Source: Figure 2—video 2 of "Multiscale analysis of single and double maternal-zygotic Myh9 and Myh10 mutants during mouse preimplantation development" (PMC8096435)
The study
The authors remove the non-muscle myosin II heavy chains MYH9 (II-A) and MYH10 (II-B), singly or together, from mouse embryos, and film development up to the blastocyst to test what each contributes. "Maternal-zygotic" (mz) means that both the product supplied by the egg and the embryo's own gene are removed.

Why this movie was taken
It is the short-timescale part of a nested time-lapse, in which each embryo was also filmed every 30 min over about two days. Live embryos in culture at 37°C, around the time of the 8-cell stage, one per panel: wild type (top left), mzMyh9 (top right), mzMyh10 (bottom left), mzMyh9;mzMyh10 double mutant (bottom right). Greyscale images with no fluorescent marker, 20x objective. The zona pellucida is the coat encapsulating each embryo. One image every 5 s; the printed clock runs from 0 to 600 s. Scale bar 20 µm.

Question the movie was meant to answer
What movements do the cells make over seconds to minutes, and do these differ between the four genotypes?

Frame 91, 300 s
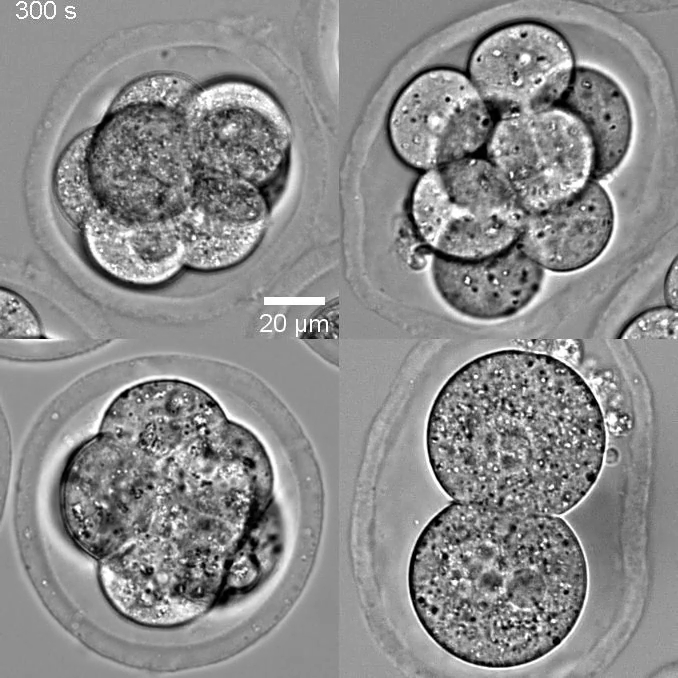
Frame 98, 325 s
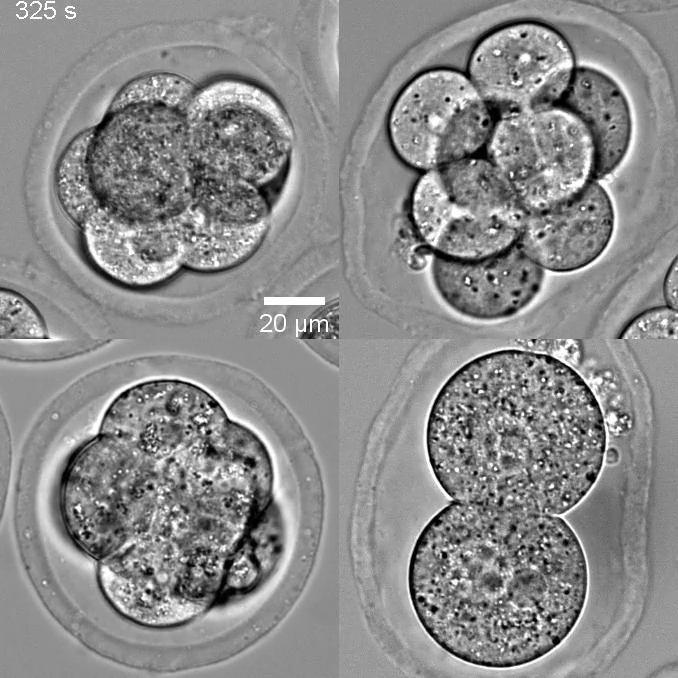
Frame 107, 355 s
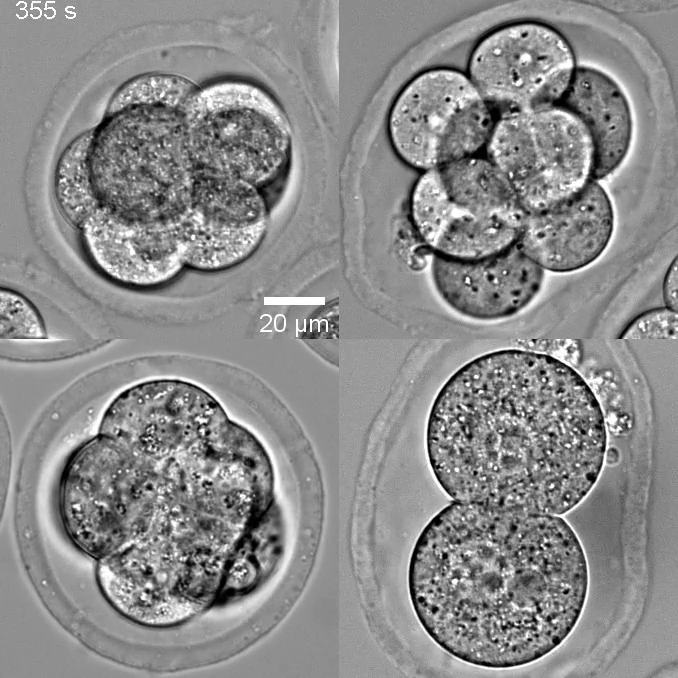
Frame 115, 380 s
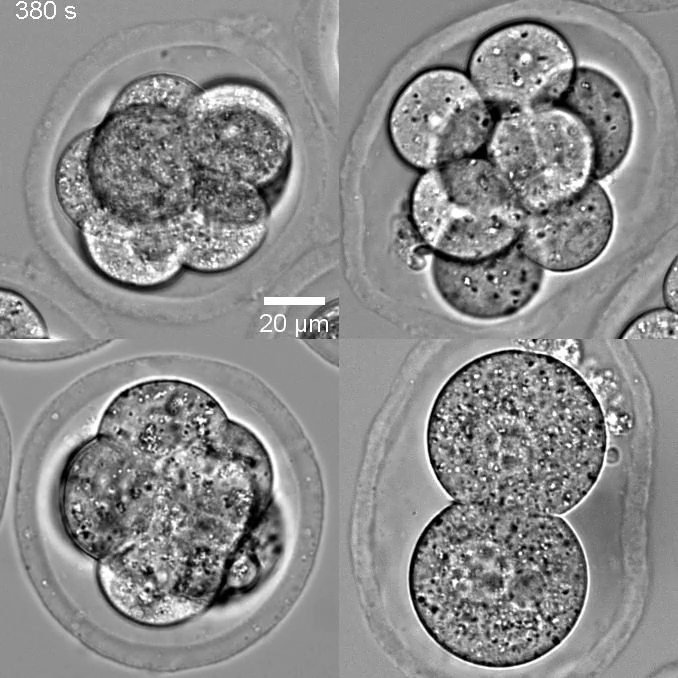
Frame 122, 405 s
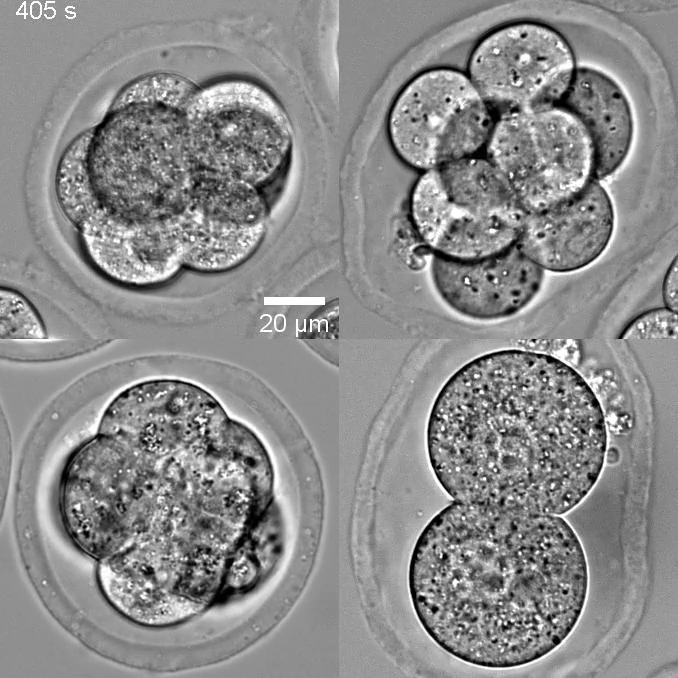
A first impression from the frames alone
The rim of one giant cell's nucleus-like body fades over about two minutes and does not return. Seen: the larger round body in the lower blastomere is sharply rimmed near 55 s and 210 s. Its rim softens after about 300 s, is barely visible by about 435 s and stays faint to 600 s. Nearby granules remain sharp, and the cell outline and notch hold steady. Known: the nuclear envelope disassembles at mitotic entry, and myosin II is not needed for that step. Inference: the movie may have caught envelope breakdown in a large cell, possibly multinucleate, without obvious surface change. The alternative is that the nucleus drifted out of focus while other granules stayed in the plane. Earlier sharpening and blurring of the same body makes that a serious alternative.

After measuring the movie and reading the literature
Round body in giant cell fades from focus
In one giant mouse cell lacking myosin II, the bright rim of a round body fades over a few minutes, but its interior stays clearer of granules than the rest of the cell and the nucleus-like spots beside it remain, so it more likely slipped out of focus than dissolved for cell division; a second focal plane would be needed to prove it.

What cannot be tested comes first: the published film has one focal plane, no label, and no later frames of this embryo. Whether the body left the focal plane is an inference from one body in one cell.

The film shows a double mutant with two giant cells. In the lower one, a round body about 14 µm across lies beside an area with dark nucleolus-like spots. Its rim does fade: contrast averages 85 in the first 110 s, 55 at 360-430 s and 51 at the end, where 95% of background placements lie below 50. It had dimmed to 69 and recovered to 80 before that, so a dim rim need not mean a lost envelope.

Is the body gone? Compared with 60 equal discs elsewhere in the cell, its place is still darker and poorer in granules at 500-600 s, on four of four measures, two of them by thin margins. The interior has also drifted slowly toward cytoplasm, which counts against a purely static body seen out of focus. Both nucleolus-like spots in the cell persist. In five of five episodes I inspected in three double-mutant embryos, such spots vanish within one 30-min interval; division or an apparent attempt followed. That sampling cannot say which goes first, rim or spots, so this is supportive, not decisive. I had claimed that the neighbouring spot fades with the rim; with free positioning it loses only 7%, and I withdraw that.

Figure 5 video 1 offers one precedent: a rimmed body beside a nucleus, then a granular disc in its place that outlasts the loss of nucleoli and a division. If these are one object, it is not a nucleus. The rim changes there are near the noise limit, so it is a precedent for identity more than for fading. The small inferred volume, about 1.4 pL against 2.24 pL for 8-cell nuclei, and the absence of a nucleolus point the same way.

The cell outline and granules do not blur, so the stage did not drift; the body would have to move or tilt by itself. A vacuole changing its contents remains possible.

The source paper describes vacuoles and giant nuclei later on, not this body. Its Methods record a second plane 10 µm away, and the data set is deposited. My judgement: loss of focus about 75%, change in a vacuole about 12%, envelope breakdown about 8%. Interest is low.

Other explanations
A. Nuclear envelope breakdown (about 8%). For: rim does not return in 200 s; interior slowly approaches cytoplasm; mixing could be slow; the 30-min controls cannot show whether nucleoli vanish before or after the rim. Against: reversible dip, interior still distinct (4 of 4 measures), spots persist (2 of 2), no nucleolus seen in the body, and about 1.4 pL inferred volume against 2.24 pL for 8-cell nuclei.
B. A vacuole changing its contents, shrinking or fusing (about 12%). For: slow interior brightening; vacuoles are known in these mutants; the Fig 5 body turns from rimmed to granular. Against: no abrupt loss, radius nearly constant.
C. Whole-image drift, illumination or compression (about 5%). Against: outline and granules steady, other panels steady.

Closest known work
Nearest: PMC8096435 (source, opened): same mutants, giant nuclei and intracellular vacuoles, but vacuoles at blastocoel time and nothing on minute-scale fading.
PMC4913252 (opened): mouse nuclear volumes by stage (3.27 pL 4-cell, 2.24 pL 8-cell, 2.36 pL in double-sized cells); size reference only.
PMC3329427 (opened by keyword): cloned mouse embryos in bright field and H2B-GFP, with cytokinesis failure and later union of nuclei; no such fade in the passages read.
PMC9627164 (opened by keyword): vacuoles in human day 3-4 embryos; a known class, no minute-scale dynamics in the passages read.
PMC7028370 (search result only): envelope rupture in starfish oocytes.
Left as new: nothing established; only an unlabelled, unremarked round body in an early double-mutant cell.

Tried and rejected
First ring search and first cell-edge fit and cell masks used wrong centres and were replaced. Co-fading of a nucleolus-like spot: withdrawn after a check. Whole-image focus drift: not supported. Same embryo as Fig 5 video 1: judged different by eye from coat, debris and contact shape, not measured. Granule-pattern correlations showed no special event at 300-400 s. Ring score does not detect the bright granular phase of the Fig 5 body; that phase rests on viewing. Spot density by a different threshold region rose to near cytoplasm for bright spots at the end (12.0 against 14.5); the matched-disc test gives the narrower result used here.

